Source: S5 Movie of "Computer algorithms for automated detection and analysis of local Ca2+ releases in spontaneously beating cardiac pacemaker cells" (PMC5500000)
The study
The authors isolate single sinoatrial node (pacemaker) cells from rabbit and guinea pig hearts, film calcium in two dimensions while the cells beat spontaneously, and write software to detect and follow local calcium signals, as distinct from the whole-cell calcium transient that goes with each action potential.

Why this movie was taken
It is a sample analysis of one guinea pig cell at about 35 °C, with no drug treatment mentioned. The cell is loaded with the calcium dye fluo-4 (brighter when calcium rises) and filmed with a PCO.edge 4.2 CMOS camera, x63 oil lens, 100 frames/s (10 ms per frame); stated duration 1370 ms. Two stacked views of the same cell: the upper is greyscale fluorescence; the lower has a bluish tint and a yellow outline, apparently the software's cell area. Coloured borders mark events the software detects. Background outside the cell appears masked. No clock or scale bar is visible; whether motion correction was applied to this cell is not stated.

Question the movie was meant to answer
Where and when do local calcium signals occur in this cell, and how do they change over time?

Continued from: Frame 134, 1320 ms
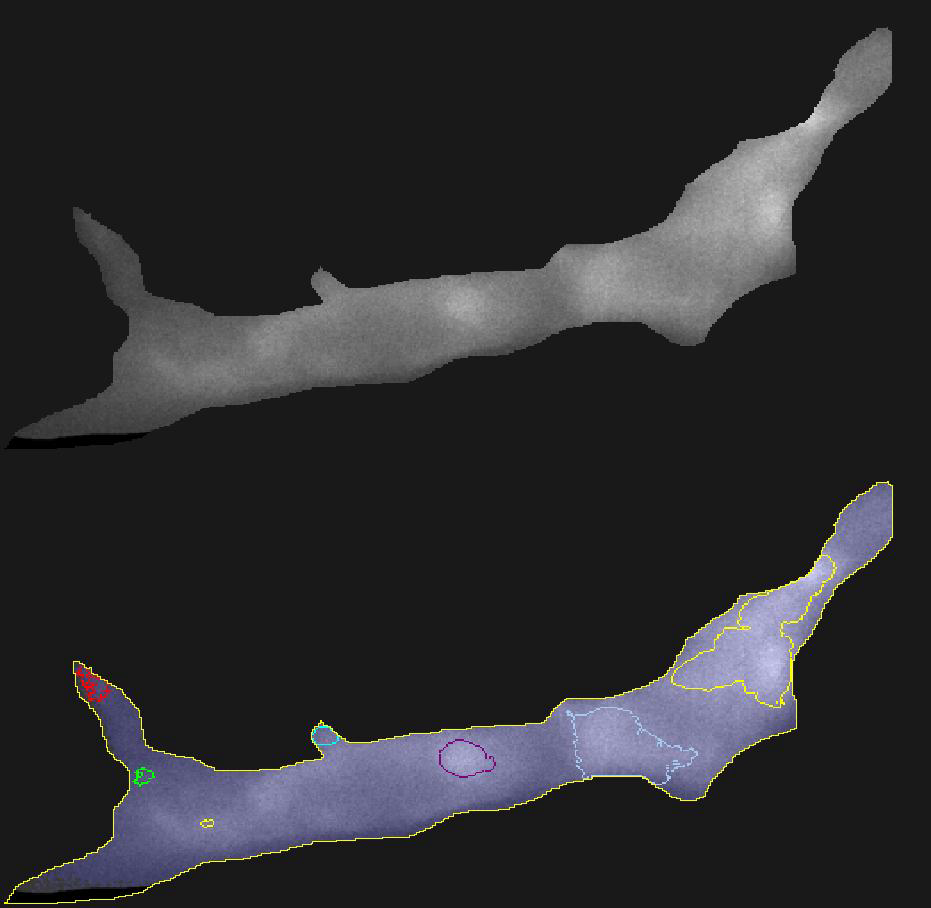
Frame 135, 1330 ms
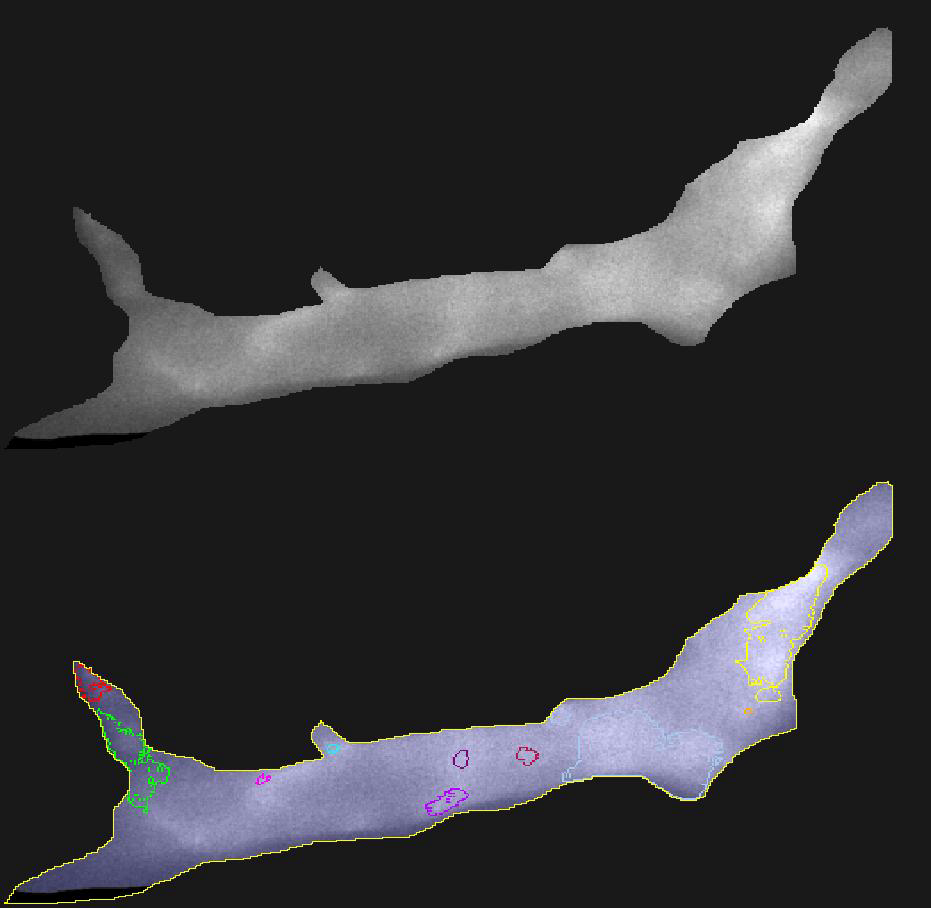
The cell now appears to begin its next whole-cell transient. Within 10 ms fluo-4 rises along the shaft, junction, broad end and neck together, with a smaller rise in the forked and terminal processes. Calcium waves in heart cells typically move only about a micrometre in this time, so an action potential opening L-type channels, which trigger ryanodine receptors everywhere, is the likelier cause. A lamp change would not selectively fill the dim band between mid-shaft and junction, as happens here.

The rise is uneven. The broad end beside the neck and the lower lobe brighten strongly, whereas the mid-shaft focus loses its contrast, perhaps because its clusters had just fired and its surroundings have caught up. Several outlines therefore shrink or break up without release ending.

The local releases at 1281–1320 ms now look like the final run-up to this beat. Their exchanger current probably helped reach threshold, but without a voltage record some could already reflect early channel opening.

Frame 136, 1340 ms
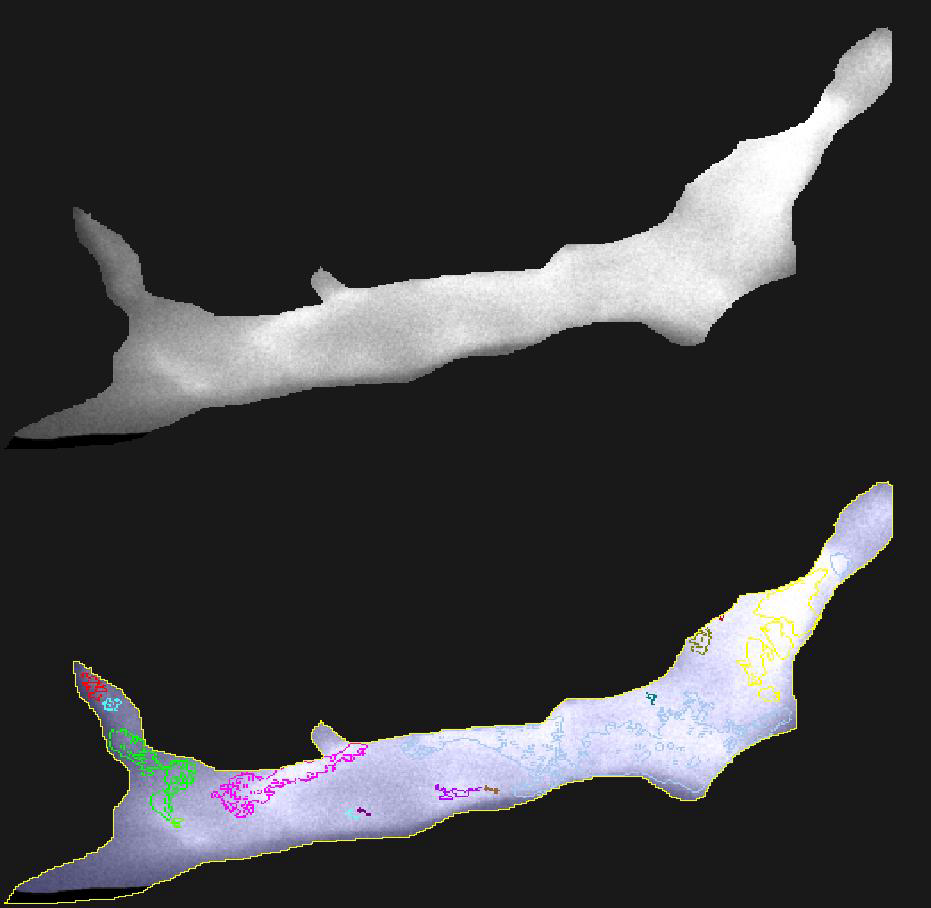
The cell commits to the beat: calcium surges through nearly the whole cytosol within 10 ms, confirming the upstroke suspected in the last note. Fluo-4 brightens much more than in the previous step along the shaft, junction, broad end and terminal process together. The gaps between earlier release sites largely fill in, as expected if L-type calcium entry is now triggering ryanodine receptors along the membrane and individual releases are merging.

The rise is still uneven. The broad end beside the neck is close to display saturation, and the upper margin of the shaft around the stub's base is brighter than the interior, perhaps because release there started early. The forked processes rise least; they were also dim in the first transient, so thin cytoplasm or less dye may explain this as well as weaker release.

The scattered, ragged outlines now probably trace uneven parts of one transient rather than independent local releases.

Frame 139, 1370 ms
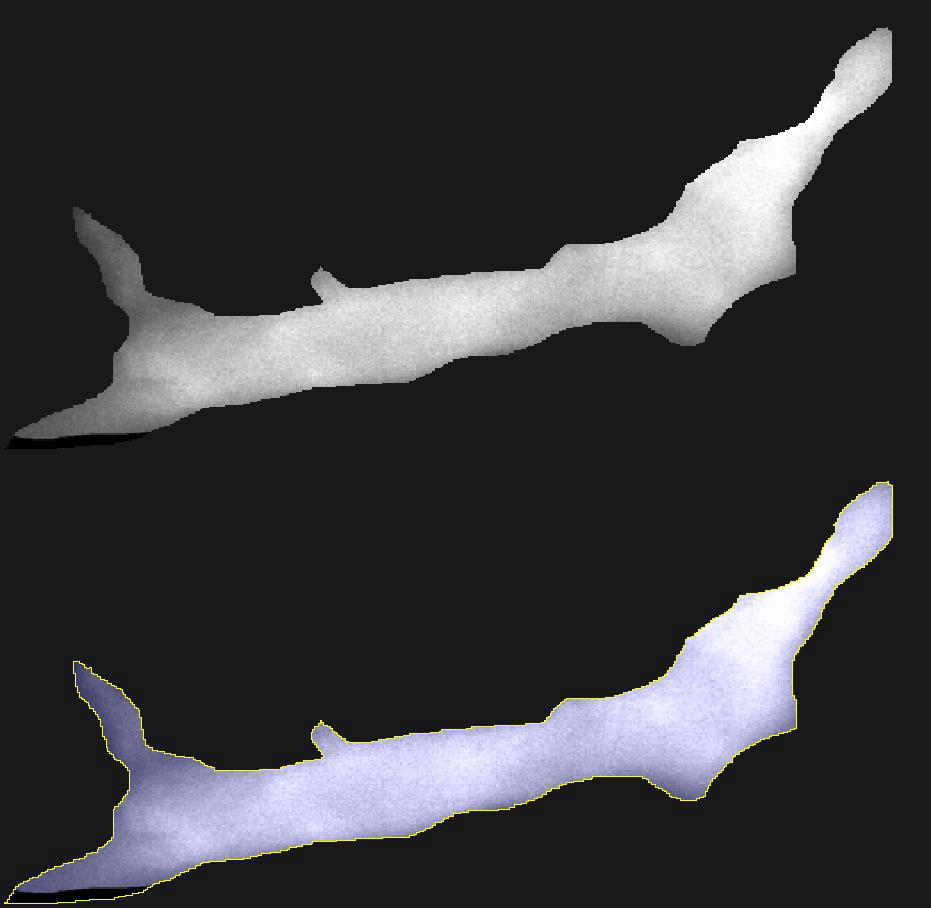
The cell reaches the peak of its whole-cell transient and begins to clear calcium again, closing the cycle. Fluo-4 climbs further to a maximum at 1350 ms, about 30 ms after the steep rise set in, and the once-dim interior of the shaft below the stub fills in, as expected when release and diffusion even out calcium across the cytosol. By 1360 ms the shaft, junction and broad end have dimmed by about 5–6%, probably because ryanodine receptors are closing while SERCA and the exchanger remove calcium. Parts of the neck and broad end are saturated, so their fall may be larger.

The terminal process lags: it is still edging up at 1360 ms, right to its tip, while the shaft is already falling. It also cleared last in the first transient, so late release, and not only slow removal, probably contributes there.

The 1370 ms picture repeats the opening frame of the recording and so says nothing about this beat; the lack of outlines there has no meaning. The earlier transient was already falling at 0 ms, so the two peaks lie at least 1.35 s apart. That is a slow rhythm: isolated guinea pig nodal cells averaged a cycle of about 0.39 s in another study (PMC5612473).

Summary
This pacemaker cell alternates between whole-cell calcium transients and local releases from its sarcoplasmic reticulum. From 0 to about 230 ms it cleared an earlier transient, probably through SERCA and the sodium-calcium exchanger, with the terminal process settling last. Weak local releases already rose against that falling background between about 100 and 220 ms. They were sparse from 230 to 400 ms, then grew more frequent (437–586 ms), stronger (645, 764 and 784 ms), near-synchronous (903–913 ms) and broad (from 1013 ms). From about 1150 ms calcium also climbed across the whole cell, slowly at first, to about 40% above its mid-diastolic level by 1320 ms. The steep upstroke followed at 1330–1340 ms and peaked at 1350 ms. In other work, exchanger current from such releases helps depolarize the membrane; voltage was not recorded here.

The 1370 ms frame is a copy of the first. The decline from 0 ms is real, the last true frame is 1360 ms, and the cycle lasts at least 1.35 s, much longer than the 0.39 s average reported for isolated guinea pig nodal cells (PMC5612473).

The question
The movie answers this for one cycle. Local signals arise in the shaft, around the stub, near the fork and in the broad end, many of them at the cell's margin, and occasionally in the upper forked process (119 and 993 ms). They start compact, then widen, shift a short way, join or fade, usually over tens of milliseconds. The part of the cell more than 10% above its mid-diastolic level stayed below about 10% until 1100 ms, then grew to about 20% by 1170 ms, 70% by 1230 ms and 95% by 1290 ms. Late on, spreading calcium and blur make single releases hard to separate from a general rise. The large early outline in the terminal process marks residual calcium, and many small outlines show no brightening. One cycle cannot show whether the pattern repeats.

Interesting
1. Several sites fired more than once within the cycle: the upper margin on the fork side of the stub (645 and 1033 ms), the margin just beyond the stub (606, 764, 1172 and 1301 ms) and the upper margin of the broad end (566, 784 and 1172 ms). These may be excitable groups of ryanodine receptor clusters that recover in about 130–400 ms. I am fairly sure of the repeated activity, less sure that the same clusters fired. Filming many beats, then staining ryanodine receptors in the same cell, would test this.

2. Distant sites brightened together at 903–913 and 1281–1301 ms while cytosol between some of them stayed dimmer, and the second episode rode on a cell-wide climb. Early depolarization or similar store refilling could synchronize them; coincidence remains possible at 903–913 ms. Confidence is moderate. Simultaneous voltage recording, then clamping the membrane at diastolic potential, would separate these: synchrony and climb surviving the clamp would argue against voltage.

3. The terminal process cleared last after the first transient and was still rising at 1360 ms in the second, when the shaft was falling. It may have sparse L-type channels, weaker coupling to ryanodine receptors or slower removal; the delayed peak favours late release. Confidence in the lag is fairly high, since this process is not saturated; confidence in the cause is low. Channel and SERCA staining would help; rapid caffeine would probe local store content and removal.

